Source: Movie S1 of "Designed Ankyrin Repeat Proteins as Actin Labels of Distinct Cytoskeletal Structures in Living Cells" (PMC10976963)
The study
The authors select small synthetic proteins, DARPins, for binding to purified actin, then put fluorescent versions into living cells by microinjection or expression and examine where they are found, comparing them with established actin labels.

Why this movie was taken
It compares one selected clone, DARPin 1784_A7, with SiR-actin, a widely used cell-permeable dye for filamentous actin derived from jasplakinolide, in the same living cell. The cells are primary human dermal fibroblasts (pHDF) on fibronectin-coated glass. Purified DARPin is delivered by microinjection, so only injected cells carry it. Confocal time-lapse at the cell-substrate plane. Three panels: left, DARPin 1784_A7 (green, Atto488); middle, SiR-actin (magenta); right, merge. The panels carry no channel labels; this assignment is inferred from the paper. The printed clock runs from 90 to 690 min over 61 frames, about 10 min apart; what time zero refers to is not stated. Scale bar 20 µm.

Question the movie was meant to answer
Where in a living cell is the injected DARPin found over time, and how does its distribution compare with that of SiR-actin?

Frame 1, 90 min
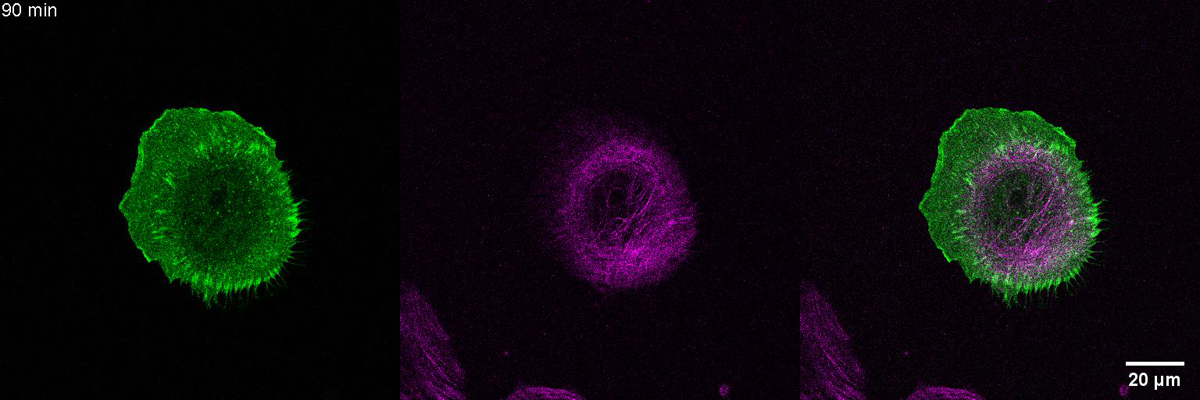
This primary fibroblast is spreading on fibronectin and already has distinct actin zones. In fibroblasts generally, Arp2/3-branched filaments assemble at the leading edge, push the membrane outward and disassemble within tens of seconds to minutes. Further in, longer-lived filaments are bundled with myosin II into arcs and stress fibers, which pull on the matrix through focal adhesions. The experiment asks which of these populations the injected DARPin marks, compared with SiR-actin.

The cell is compact and only weakly polarized. On one flank it extends a broad, smooth sheet, probably a lamellipodium, with DARPin concentrated in a thin line along its margin. The opposite margin bears fine spikes, which could be filopodia or retraction fibers; one frame cannot tell. DARPin also marks short radial streaks at the base of the sheet and along the spiky margin, where adhesions and their attached bundles would be expected, though no adhesion marker is present.

SiR-actin instead labels a ring of arcs and straight bundles around the central region and is nearly absent from the sheet and its edge. The two probes therefore overlap only partly, mainly at the ring's outer border. SiR-actin may favor older, stable filaments, while DARPin reaches dynamic ones; some of its diffuse signal is probably unbound protein. Neighboring cells show only SiR-actin, as expected if they were not injected.

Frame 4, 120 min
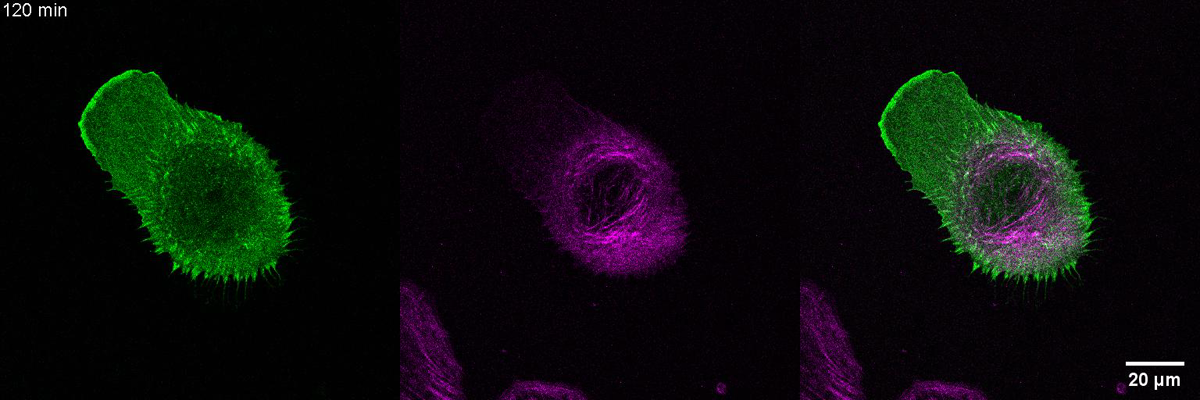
The fibroblast is breaking symmetry: its broad sheet has become one dominant protrusion, with a front that advances roughly 20 µm in 30 min while the opposite margin shifts only slightly. The cell has therefore elongated more than it has migrated. DARPin condenses into a thicker, continuous band along the advancing margin and is lost from the flanks, as expected if branched actin assembly is now confined to the front. In other migrating cells Rac signaling focuses protrusion this way, while Rho–myosin contraction restrains the sides; neither is measured here.

As the flanks draw inward, their smooth margins turn into DARPin-rich spikes. This favors retraction fibers held by adhesions over filopodia, at least on the flanks.

SiR-actin remains in the central ring and enters the protrusion only as faint haze, so the new front has not noticeably acquired the bundles this dye marks. The DARPin has not prevented the injected cell from protruding or polarizing.

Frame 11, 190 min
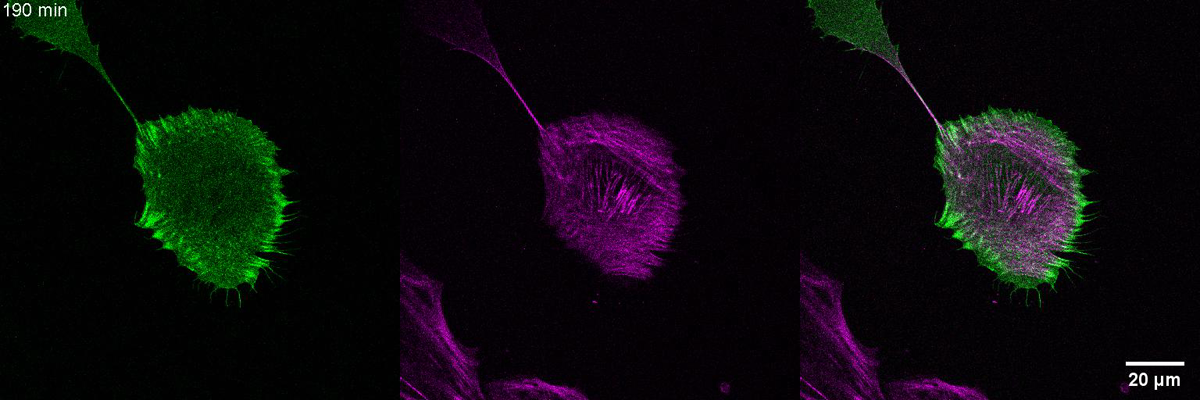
The fibroblast's front has kept crawling while its body stays anchored, so the link between them has been drawn out rather than the body pulled forward. The front leaves view after about 150 min; the broad neck narrows steadily and by 190 min is a thread roughly 20 µm long. Its smooth, concave sides suggest tension along free edges between adhesions. SiR-actin, faint there before, first outlines these sides and then fills the thread, so probably contractile bundles form or compact as the neck collapses. Both probes overlap in the thread.

The front is not the only place that protrudes. At 160–180 min a DARPin-rimmed sheet opens along the body's far flank, then turns back into a spiky margin by 190 min. Strong DARPin streaks persist at that margin and at the neck's base, consistent with firm adhesions resisting the pull. Inside, the SiR-actin arcs persist and straighten along that flank, while thick parallel bundles build up beneath the center, which DARPin hardly marks. The mismatch therefore persists as the bundles remodel.

Why the body lags is unclear: strong adhesion or weak coupling to the front could explain it, and effects of probes or illumination cannot be excluded.

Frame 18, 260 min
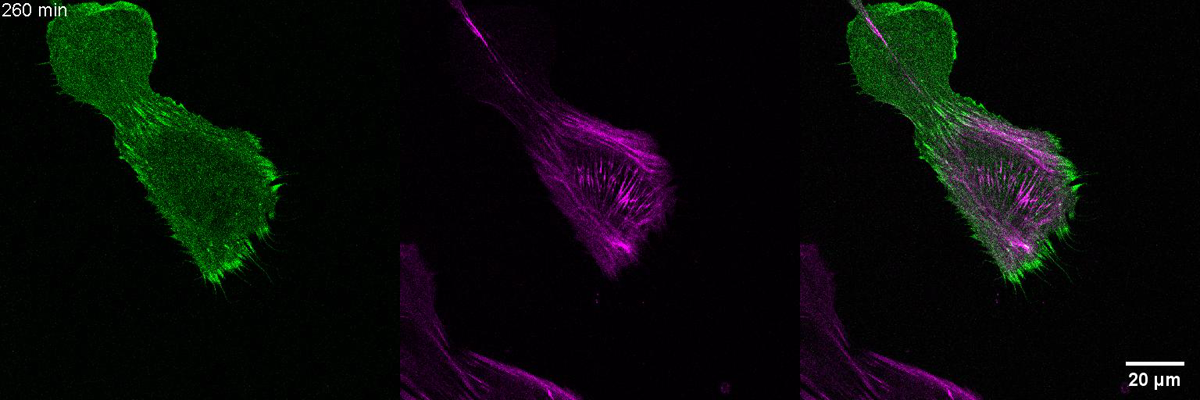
The fibroblast spreads a new sheet around the thread that links it to its distant front. The thread stays bare until 210 min. By 220 min a DARPin-rich swelling surrounds its far end, next to the old front, and by 230 min it runs down to the body. It then broadens to about 35 µm by 260 min, rimmed by DARPin, and its junction with the body becomes a broad neck. This could be protrusion restarting along the thread, probably through Rac–Arp2/3 activity, or material returning from the old front, whose visible part narrows and dims over the same minutes. Neither is measured.

SiR-actin still marks the original cable running through the sheet but labels the sheet itself weakly: at 240 min to about a tenth of its level in the body, where DARPin is about 1.5 times its body level. This repeats the separation at the first front: DARPin marks new edges and sheets, SiR-actin older bundles.

The body re-elongates toward the sheet. Its flank arcs straighten and align along the axis, DARPin streaks extend into the neck, and spikes concentrate at the opposite, tapering end, which draws in only slightly. Tension is probably being redirected along the axis, but the body has not been pulled free.

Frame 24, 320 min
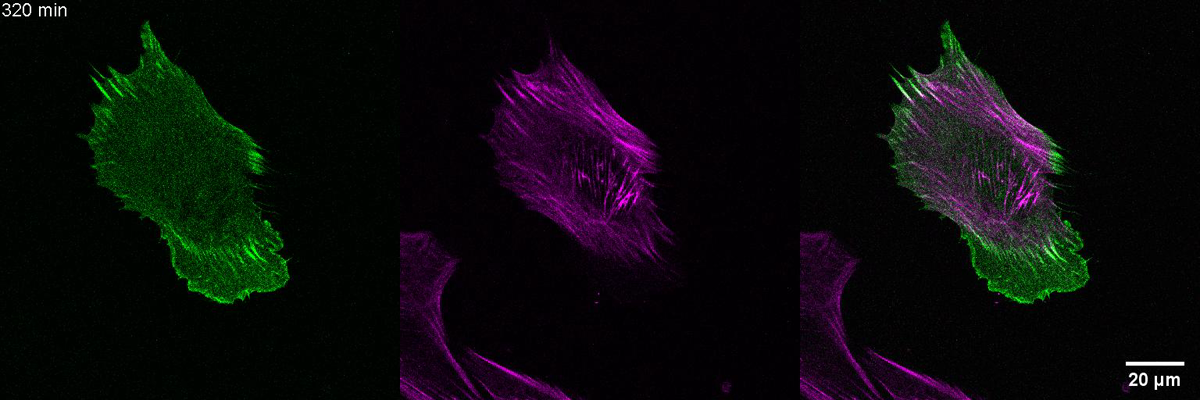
The fibroblast gives up its distant front and reverses polarity. The sheet first merges with the body as the neck widens and side lamellae spread (to about 290 min). Its outer part then withdraws, leaving DARPin-marked retraction fibers and tapering points by 300 min. Whether the off-view front was pulled in or broke off cannot be seen.

A small wedge leaves the spiky former tail at 310 min and becomes a sheet about 40 µm wide by 320 min. DARPin rims it, while its streaks persist at the base, so protrusion probably restarts beyond existing adhesions, perhaps once competition or tension from the old front eases.

SiR-actin is nearly absent from this sheet, yet it now fills the surviving part of the old one, where it has climbed from about a tenth of body level at 240 min to near body level by 310 min, in bundles whose outer ends DARPin marks. In other cells SiR-actin binds slowly and stains long-lived arcs and stress fibers far better than lamellipodia (PMC6637207), so filament aging and slow dye binding would give the same picture and cannot be separated here.

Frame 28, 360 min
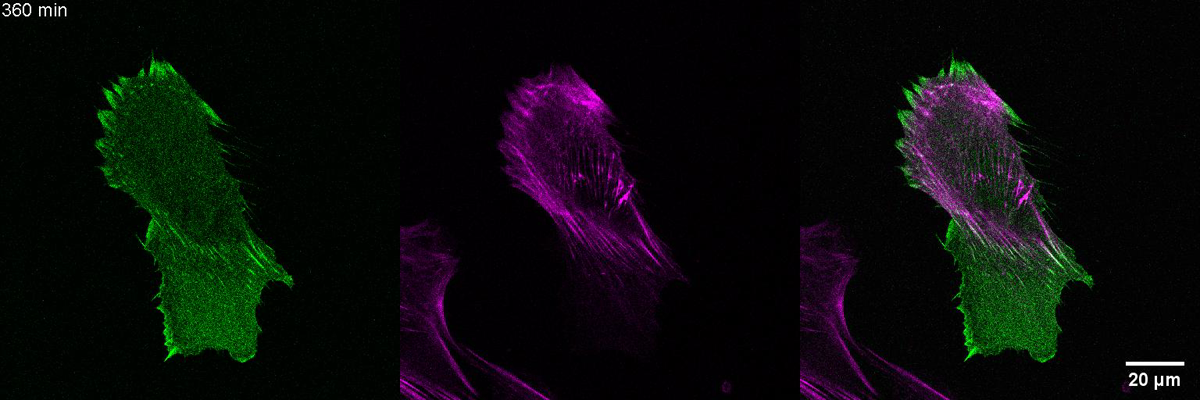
The fibroblast drives its reversed polarity with a fast new front that soon slows. The sheet advances about 20 µm along the cell's axis by 360 min, fastest at first, while the old front's tip retracts roughly 10 µm. A broad DARPin-rich patch at 330 min is probably a ruffle, where newly assembled actin folds back or lifts instead of extending on the substrate. Later the sheet's sides turn concave and its corners pointed, suggesting that tension now limits spreading.

DARPin also fills the sheet about 1.6 times more brightly than the thicker body. Unbound probe alone would not readily explain this, so some probably binds a fine actin meshwork.

SiR-actin bundles compact along the flanks and extend into the DARPin streaks at the sheet's base, while the sheet's outer part gains only faint haze. This fits bundles maturing from existing adhesions and coupling the front to the body. One free flank retracts by up to about 12 µm, leaving DARPin-marked retraction fibers, and the thick central bundles nearest it shorten into a tight cluster, probably because their ends lost anchorage. That cluster barely moves, so the cell is elongating toward its new front rather than traveling.

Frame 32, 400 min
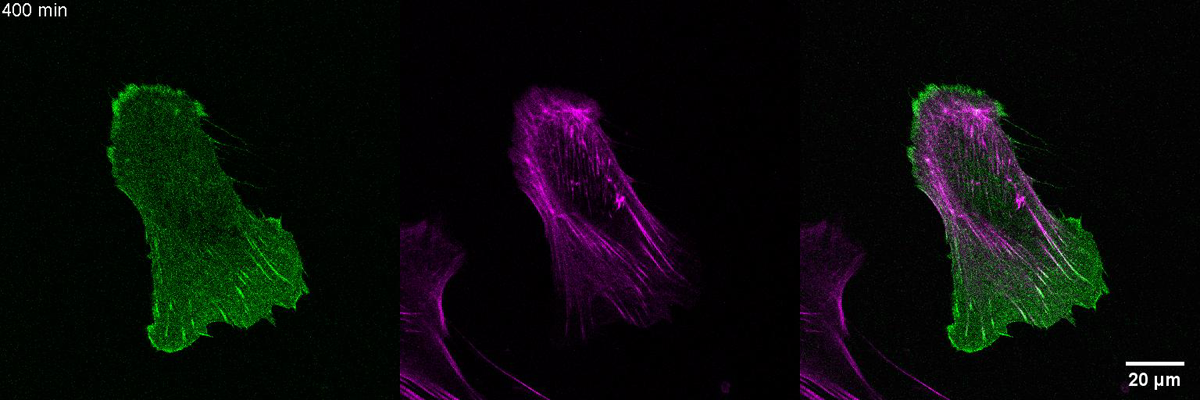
The fibroblast keeps its reversed polarity but rebuilds the front rather than extending it. By 370–380 min the sheet's leading margin collapses into concave arcs between DARPin-marked spikes, retraction fibers whose tips apparently stay anchored. At the same time a DARPin-rimmed lobe grows about 10 µm from the flank corner where the thickest bundles end. By 400 min protrusion also resumes over the collapsed side, leaving DARPin streaks inside new sheet near the former spikes. Held adhesions therefore probably gave the edge sites to restart from. The front gains width, to about 55 µm, but no net length.

SiR-actin bundles fan into the older sheet by 380 min, about an hour after it formed, while the new lobe's rim remains DARPin-only. This fits bundle maturation, though delayed dye binding remains possible. The thick central bundles by the retracted flank finish shortening by about 370 min, into a bright SiR-actin clump that DARPin does not mark.

The rear keeps withdrawing, another 10 µm or so, no faster than over the previous 40 min, as its spikes shorten. The clump shifts only about 2 µm forward, so the rear margin comes in while the body hardly follows.

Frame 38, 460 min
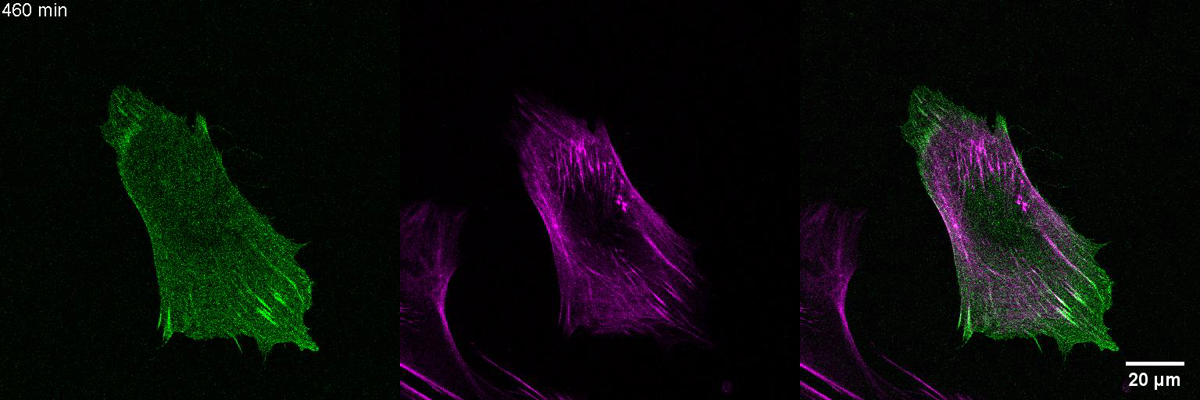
The fibroblast again fails to commit to one direction: its front advances and then stalls, and its rear, after withdrawing, resumes protrusion. At 410 min a ruffled, DARPin-rich margin fills the gap between the lobe and the former spikes. By 430 min the corner below the lobe extends about 16 µm into a DARPin-marked point. The front then gains little, and its margin bows inward between pointed corners, probably because tension outweighs protrusion. The rear edge retracts about 7 µm by 430 min, leaving DARPin-marked spikes; from 440 min a new sheet grows about 11 µm out of one rear corner. The central SiR-actin clump moves less than 2 µm, so the body stays put.

The front sheet's actin also reorganizes. The oblique SiR-actin bundles at its base thin out and fragment, while fine arcs parallel to the margin and diffuse label appear behind the front from about 430–440 min. Such arcs usually form when myosin gathers lamellar filaments. DARPin still overlaps SiR-actin at the remaining bundles' outer ends.

By 460 min SiR-actin marks thin bundles inside the roughly 20-min-old rear sheet, at about a fifth of its body level. The dye can therefore appear in new sheet within that time, although these bundles may extend from older ones.

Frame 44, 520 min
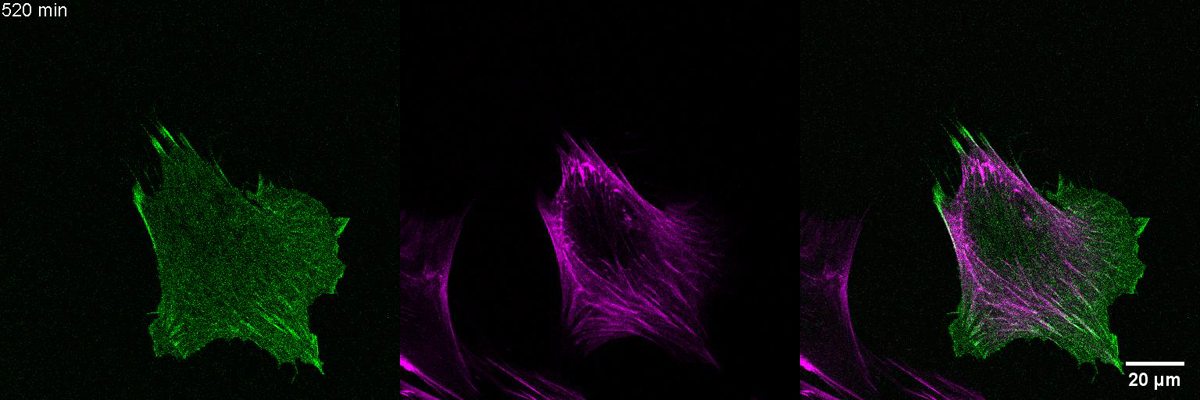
The fibroblast now shifts its weight away from the old rear, but with competing protrusions rather than one front. A DARPin-rimmed sheet opens along the flank by 470 min and becomes a rounded lobe extending almost 20 µm beyond the old margin. At 490–500 min the front corner also shoots out of view, then narrows and has pulled back by 520 min while the flank lobe persists, as if protrusions compete for limited activity or membrane.

The rear sheet proves transient: it collapses into DARPin-rich spikes, and the rear margin withdraws about 20 µm overall. Between 510 and 520 min the margin between the spikes caves in, leaving thin retraction fibers, so some attachments there have given way. The spike tips also shift inward, so some adhesions probably slide or release. The central SiR-actin structures move roughly 5 µm, so the body now follows modestly.

SiR-actin bundles re-form across the older front sheet, so their earlier thinning was temporary and may have been part of remodeling. The older part of the flank lobe gains SiR-actin haze and fine streaks, while DARPin marks its rim and fine radial fibers.

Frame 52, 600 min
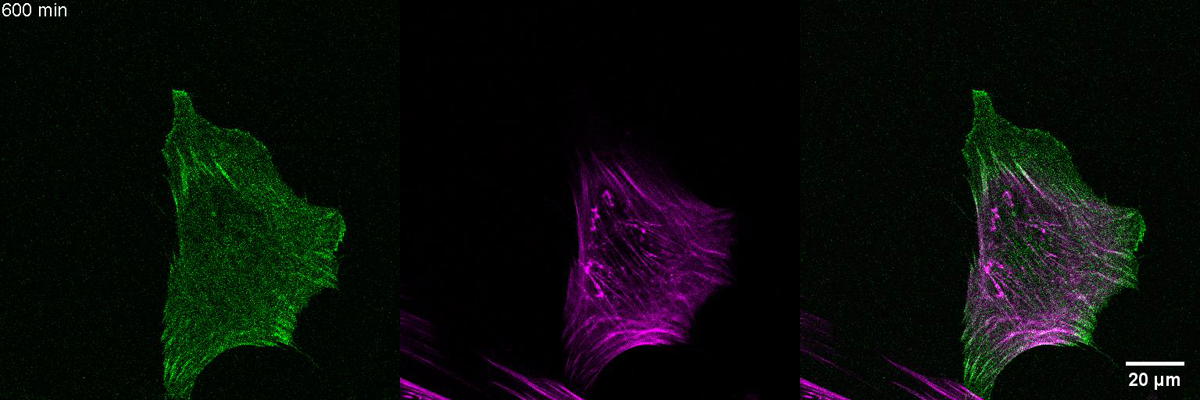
The fibroblast finishes pulling in its old rear, then reverses, and that end becomes the main protrusion. From 520 to 550 min the rear margin gives way by up to about 14 µm more, and the central SiR-actin structures move roughly 6 µm, the quickest body movement so far. As the margin caves in, SiR-actin there condenses into a scalloped rim, then into lasting clumps that DARPin barely marks. These are probably bundles that collapsed when their anchorage was lost; SiR-actin itself can also produce bright aggregates in other cells (PMC12684325). From 570 to 600 min a new sheet advances about 20 µm beyond this margin, rimmed and filled by DARPin and nearly free of SiR-actin. DARPin streaks remain at its base, where SiR-actin bundles end.

At the opposite end, one corner extends out of view by 550 min while the other withdraws about 12 µm, mostly after 570 min, leaving a thin fiber. SiR-actin arcs thicken along the concave margin between them, probably a contractile edge under tension.

SiR-actin now fills the older part of the flank lobe to about two thirds of its body level, again matching filament maturation or slow labeling. An apparently uninjected neighbor also retracts, so such remodeling does not require DARPin.

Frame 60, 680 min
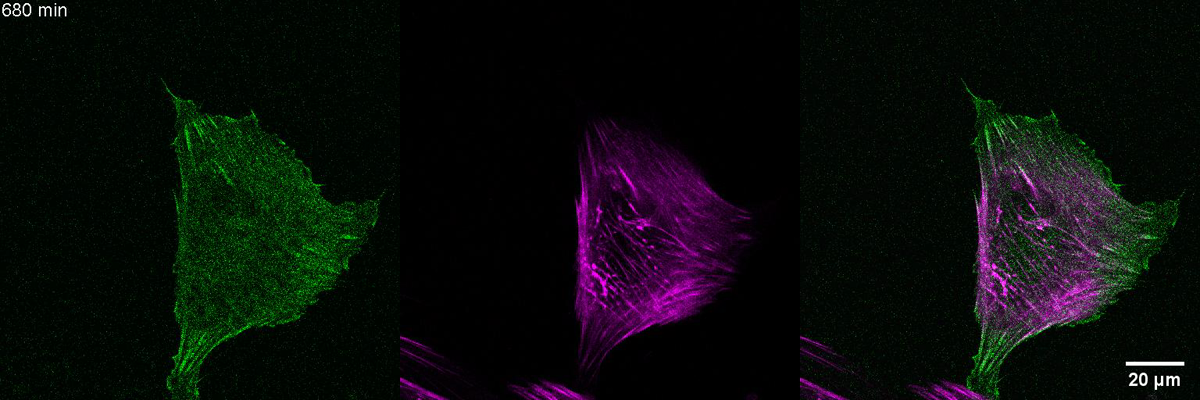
The fibroblast merges its competing protrusions into one broad front along the former flank, turning its axis sideways. The withdrawing corner opposite the old rear releases by 630 min; the SiR-actin arcs along its concave margin straighten into a diagonal edge, as if an adhesion holding that tension had let go. A DARPin-rimmed sheet spreads from this edge by about 650 min, the flank lobe gains at least 10 µm, and the gap between it and the old-rear sheet fills in.

The opposite side becomes a straight edge lined by compacted SiR-actin bundles and draws in by a few micrometers, up to about 7 µm, probably a contractile trailing edge. The body follows only slightly. At one end of this edge, the old-rear sheet's tip withdraws about 10 µm and is blunt by 670 min; at 680 min a narrow, DARPin-marked process juts more than 10 µm beyond it. It reaches past the previous margin, so it is new protrusion rather than a retraction fiber. The other end narrows to a stalk.

SiR-actin reaches the old-rear sheet as fine parallel fibers over about an hour and enters the newer sheet within about 20–30 min, while DARPin still marks the outermost margins. The SiR-actin clumps persist, so they turn over slowly.

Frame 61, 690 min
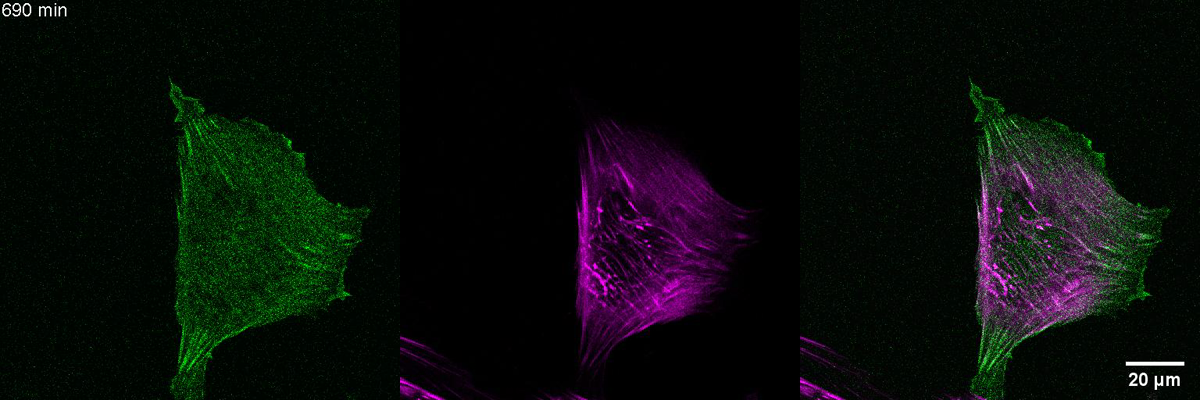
The fibroblast redistributes protrusion along its broad front with little net advance. Over 10 min the flank lobe's leading corner pulls back about 3 µm and loses its fine spike, while its other corner advances roughly 6 µm and ends in a DARPin-rich point. The margin between them turns concave, probably held taut between anchored corners. The adjoining margin gains about 3 µm in places and absorbs some spikes. At the old-rear end, the narrow process that had just grown out widens into a ragged, DARPin-rimmed outgrowth without extending further. The body barely moves, and the straight SiR-actin-lined edge holds, so I cannot say that the sideways axis will last.

SiR-actin still stops short of the newest margin. Its clumps persist with small rearrangements, so they are stable but not fixed.

The recording therefore ends with complementary patterns: DARPin marks edges, spikes and probable adhesion ends and is also diffuse through the cell, whereas SiR-actin favors bundles and clumps. A difference in filament lifetime or organization would explain this, but so would a dye that binds slowly or is carried inward with the filaments it holds; probe access and unbound DARPin also remain open.

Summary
The fibroblast moves by balancing two actin systems: filaments at the margin that probably push the membrane outward, and bundles that probably pull on anchored adhesions. At 90 min it is compact, with a DARPin-rimmed sheet around a ring of SiR-actin arcs. It polarizes by 120 min, but its body stays anchored and the link to the front thins to a thread by 190 min. From 220 min a sheet spreads around that thread, then withdraws, and a new front leaves the former tail at 310–320 min. This front reaches about 55 µm wide by 400 min as SiR-actin bundles enter it. Flank and rear protrusions then compete: a flank lobe opens by 520 min, the old rear collapses inward by 550 min and re-protrudes at 570–600 min. By 680–690 min these merge into a broad sideways front opposite a straight, bundle-lined edge. Protrusion repeatedly outpaces release of old attachments: central SiR-actin structures travel only about 12 µm from 190 to 610 min, roughly half of it at 520–550 min when the rear lets go.

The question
The movie answers this largely for one cell. DARPin 1784_A7 is diffuse but enriched at protruding margins, new sheets, spikes and streaks that are probably adhesion-linked. SiR-actin favors arcs, bundles and clumps. In ground covered about 10 min earlier, DARPin averages about 1.3 times its level in the cell interior, SiR-actin less than a tenth. They overlap along some bundles, especially outer ends and tensed edges (400, 520, 690 min), but their pixel-by-pixel correlation stays low (about −0.1 to 0.3). DARPin's margin-to-interior ratio, averaged around the cell, falls from about 1.25 at 90 min to 0.9 at 690 min, perhaps through bleaching, probe loss or fewer active edges. Preference for long-lived structures over lamellipodia is known for SiR-actin (PMC6637207), so its absence from new sheets does not mean that filaments are absent. The movie does not prove that every DARPin structure is filamentous actin and has no unbound-probe control. A second movie from the study gives partial support: another DARPin, 2356_E5, leaves the margin of a U2OS cell unaccented, so rim labeling is not automatic for such proteins, though cell, substrate and delivery differ.

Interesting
1. New sheets gain SiR-actin gradually: on average about a quarter of interior level after 30 min, half after an hour, and parity after roughly 100 min, although thin bundles can appear within 20–30 min. Filaments may mature into a form the dye prefers; slow binding, or inward flow of filaments that hold the dye, would look similar. The time course is clear, its cause open. Test with tagged actin, probes of graded off-rate, and varied dye-loading times.

2. DARPin barely marks the central bundles and the clumps that SiR-actin labels strongly. Clumps form by about 370 min and again at 530–550 min, each time beside a margin that is retracting, so they are probably bundles that collapsed after losing anchorage. SiR-actin can itself cause bright aggregates (PMC12684325). Tropomyosin or myosin might block DARPin, or the dye might compete with it or alter filaments. The mismatch is clear, its cause uncertain. Test DARPin without SiR-actin, then with phalloidin after fixation, and compare binding to bare and decorated filaments.

3. Protrusion restarts at former tails and collapsed margins (310–320, 400–410, 440–450, 570–600 min). Retained adhesions may seed new fronts, perhaps through local Rac activity. The recurrence is clear, but the mechanism is a guess. Test with paxillin and Rac reporters in uninjected controls, and by releasing retraction fibers with a laser.

